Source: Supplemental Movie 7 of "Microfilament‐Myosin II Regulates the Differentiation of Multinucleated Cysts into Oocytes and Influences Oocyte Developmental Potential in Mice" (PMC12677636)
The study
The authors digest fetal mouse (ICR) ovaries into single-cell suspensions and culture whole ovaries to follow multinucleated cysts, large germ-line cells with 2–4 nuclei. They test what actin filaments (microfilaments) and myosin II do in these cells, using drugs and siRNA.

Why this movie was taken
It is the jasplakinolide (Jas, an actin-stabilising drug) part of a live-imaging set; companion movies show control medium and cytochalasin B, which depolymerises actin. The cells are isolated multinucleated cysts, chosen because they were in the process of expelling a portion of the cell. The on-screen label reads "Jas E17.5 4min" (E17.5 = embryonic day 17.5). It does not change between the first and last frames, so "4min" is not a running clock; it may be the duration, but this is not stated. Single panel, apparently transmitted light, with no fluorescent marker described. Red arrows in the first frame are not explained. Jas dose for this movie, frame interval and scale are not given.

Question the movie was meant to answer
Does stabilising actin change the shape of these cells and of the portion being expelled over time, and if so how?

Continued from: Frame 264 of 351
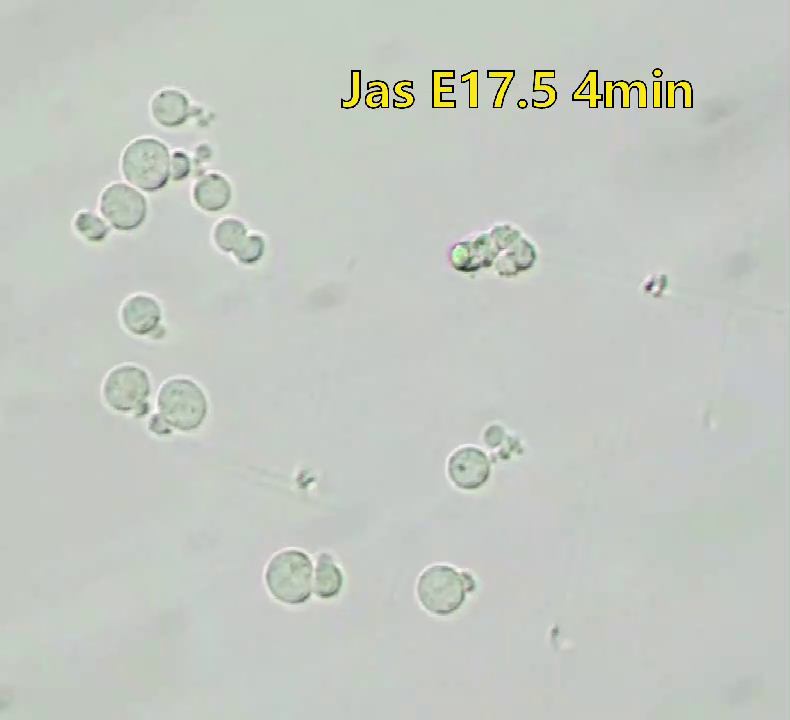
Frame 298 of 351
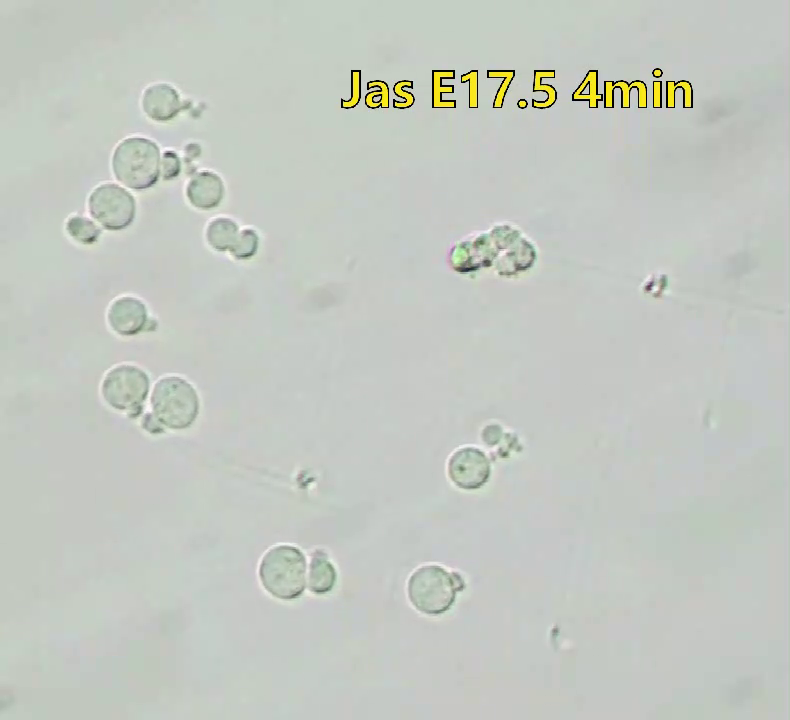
The cysts still show no abrupt remodelling. The rounded bodies keep nearly the same size, no lobe refills, and no neck breaks, so the strong contraction and cytoplasmic flow seen early on don't resume. At most, the third arrowed cell's small lobe becomes slightly smaller against its large partner.

The cells mainly drift and turn gradually. The small cyst above the lower pair moves farther than its bud and swings around it, with the bud still attached, so their junction bends easily. The unarrowed two-lobed cell also turns slightly, keeping its cleft. In the lower pair, the right cyst drifts close to its stationary neighbour without visible fusion or exchange of contents.

The third arrowed cell drifts again, both lobes together, so its earlier pause was only a light hold. Lobes that move as a unit fit adhesion or a surviving bridge. The lasting shapes fit a stabilised cortex that can't be rebuilt, but failing cells or balanced pressures would still look the same.

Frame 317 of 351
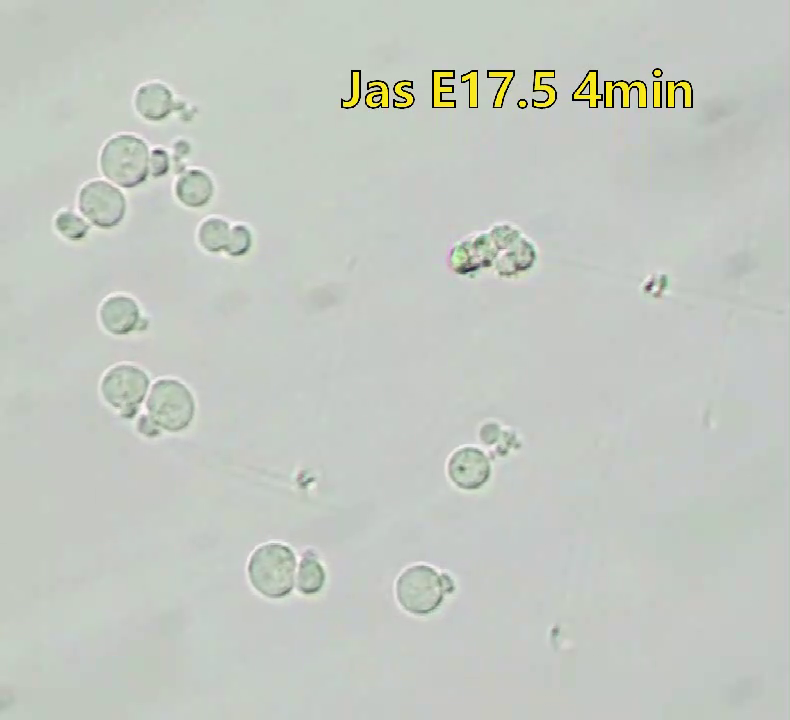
The cysts remain in their settled shapes, with no visible flow of contents between lobes, no new bleb and no separation. Passive motion dominates: most drift the same way with their remnants, and the third arrowed cell now travels as far as its neighbours, its large and small lobes keeping nearly the same spacing. About half of its travel comes in one quick hop shared with the upper arrowed cells and the lower right cyst, while the lower pair does not hop, so the move isn't crawling.

The unarrowed two-lobed cell turns until its lobes lie almost side by side, so any apparent change in its cleft is better explained by viewing angle than by constriction.

In the lower pair, the drifting cyst comes up against its stationary neighbour, and both stay round without visibly merging, consistent with intact membranes and tense surfaces. The stationary cyst's remnant shifts slightly around its body, probably nudged by the contact, yet stays attached, so the junction may be flexible rather than rigid. That fits either a slender bridge or adhesion. Lasting shape still doesn't distinguish a stabilised cortex from balanced pressures or failing cells.

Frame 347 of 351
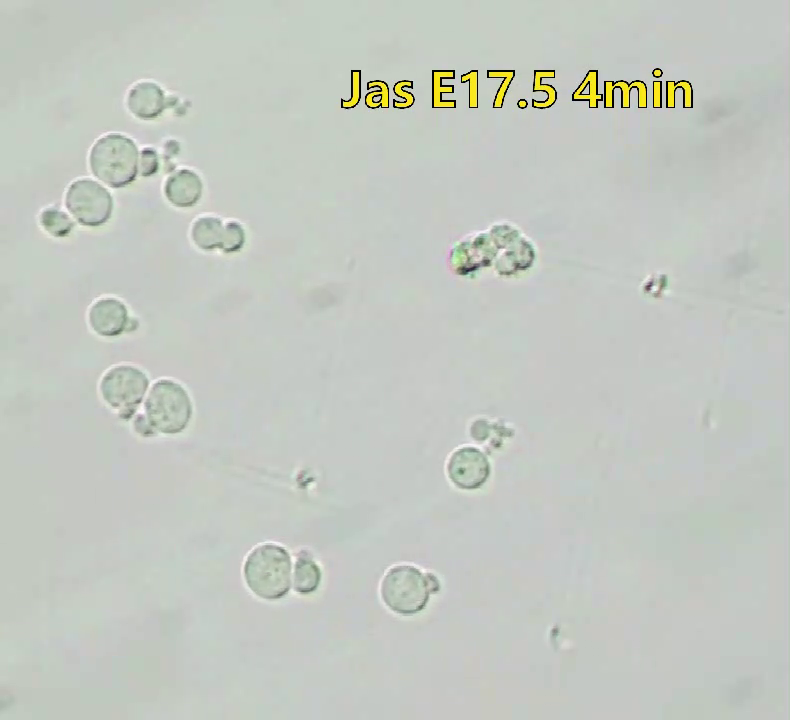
The cysts still do not remodel: their bodies stay round, their dense remnants neither refill nor empty, and no neck visibly breaks. Most drift on with their remnants, while the third arrowed cell lags and the unarrowed two-lobed cell keeps its cleft, so uneven, intermittent sticking probably sets who moves.

In the lower pair, the drifting cyst is largely held back by its stationary neighbour. The two press together without merging, and the drifting one looks slightly oval, as a deformable cell under membrane and cortical tension might, although rotation could do the same.

The stationary cyst toward the lower right shows its parts responding differently: its body stays put while its fragment cluster moves with the current and swings around it. Those fragments are therefore flexibly tethered at best, possibly loose debris.

Over the whole movie, early transfer of contents gave way to a lasting lopsided shape without demonstrated separation. Compacted, stabilised actin could explain this, but only the control comparison could attribute it to jasplakinolide.

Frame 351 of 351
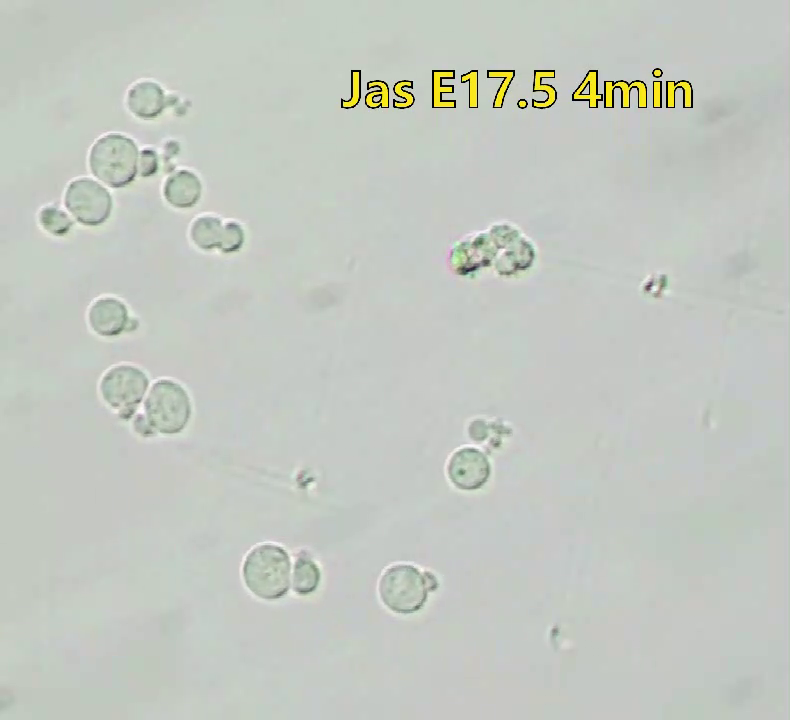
The cysts did not visibly remodel over these last four frames, and the movie ends with them in the lopsided form they had largely reached before its midpoint: each rounded body keeps its size, the dense remnants neither refill nor come free, and the unarrowed two-lobed cell keeps its cleft. Only slight passive drift continues. The third arrowed cell moves with its two lobes still pressed together, and in the lower pair the touching cysts stay in contact without merging. The cyst toward the lower right holds still while its fragment cluster shifts very slightly with the current, again suggesting at most a loose tether.

The persistently sharp outlines argue against widespread membrane rupture, but don't show that the cells are healthy. Early on, contents moved between lobes, probably by contraction; change then slowed to a creep without a demonstrated final cut. The third arrowed cell's large lobe kept gaining on its small one to the end, so its cortex, or the channel between the lobes, wasn't fully locked. Stabilised actin that can't be recycled could contribute to the slowing, but this movie alone can't exclude balanced pressures or declining cells.

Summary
These fetal germ-line cysts carry lobes across clefts. Actin-myosin tension and pressure probably drive cytoplasm between connected lobes, toward weaker cortex. There is no running clock. Shared jumps at frames 89, 176 and 264 split the movie into four equal parts, so it is probably joined from four recordings, and times are given only as frame numbers.

At frame 1 most cysts are irregular, with broad junctions or side buds. By frame 45 lobes change size reciprocally, and through frame 133 contents gather into one smooth body while the partner crumples or tapers. One unarrowed cyst fills its bud from its body: the bud starts at about a quarter of its partner's outline area and ends slightly larger.

From about frame 141 change slows to a creep. The small cyst above the arrowed pair finishes rounding by about frame 203, the uppermost arrowed cell's remnant loses about a fifth of its area, and the third arrowed cell's large lobe gains about 14% while its small lobe loses about 11%. The second arrowed cell stays constant. Passive drift and turning otherwise dominate. No cut is demonstrated.

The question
Yes, the cells change shape under jasplakinolide, mostly between frames 1 and 141: irregular bodies round up, and many side portions become small and compact. The side portion does not always shrink. In three cysts a small lobe or new outgrowth becomes the larger part. Afterwards these forms mostly persist, and no remnant is seen to separate.

The companion movies support a drug effect. In control medium the cysts stay ovoid, waisted or knobbed: their bodies' width-to-length ratio stays near 0.63 from start to end, against a rise from 0.68 to 0.79 by frame 133 here. With cytochalasin B, the arrowed cysts lose their clefts and their lobes merge into one mass. So contents sorting into a sphere and a compact remnant is not simply what isolated cysts do in this set, and differs from what follows actin loss. These are single fields with unknown drug timing and no viability check. The slowing and the lack of separation can't be credited to the drug, since no cut is evident in the control either.

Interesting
1. The body and the side lobe can exchange roles, in the uppermost and third arrowed cells and the unarrowed two-lobed cyst. The portion to be expelled may not be fixed in advance. A small lobe filling from a larger one runs against equal surface tension, so the larger lobe was probably contracting harder. I'm fairly confident of the volume change, but not of where the nuclei go. Membrane and DNA labels with three-dimensional imaging would show this.

2. Many separate cysts round up in the same early period, then slow. Because control cysts don't, drug arrival seems a likelier trigger than warming or recovery from digestion. Jasplakinolide also rounds up sparse adherent epithelial cells (PMC5552318), though losing attachment is part of that. I'm confident of the shared timing, but less sure of its cause. Timed drug addition, myosin inhibition and a live actin reporter would separate these.

3. Remnants look dense, and some shift around their bodies without leaving, notably at frames 317 and 347. They may concentrate actin or organelles and hang from a flexible bridge, or be sticky debris. The slow late transfer in the third arrowed cell hints that at least its lobes stay connected. I'm moderately confident of the loose attachment, but not of continuity. Photobleaching cytoplasmic GFP in one lobe, with actin and organelle labels, would test this.

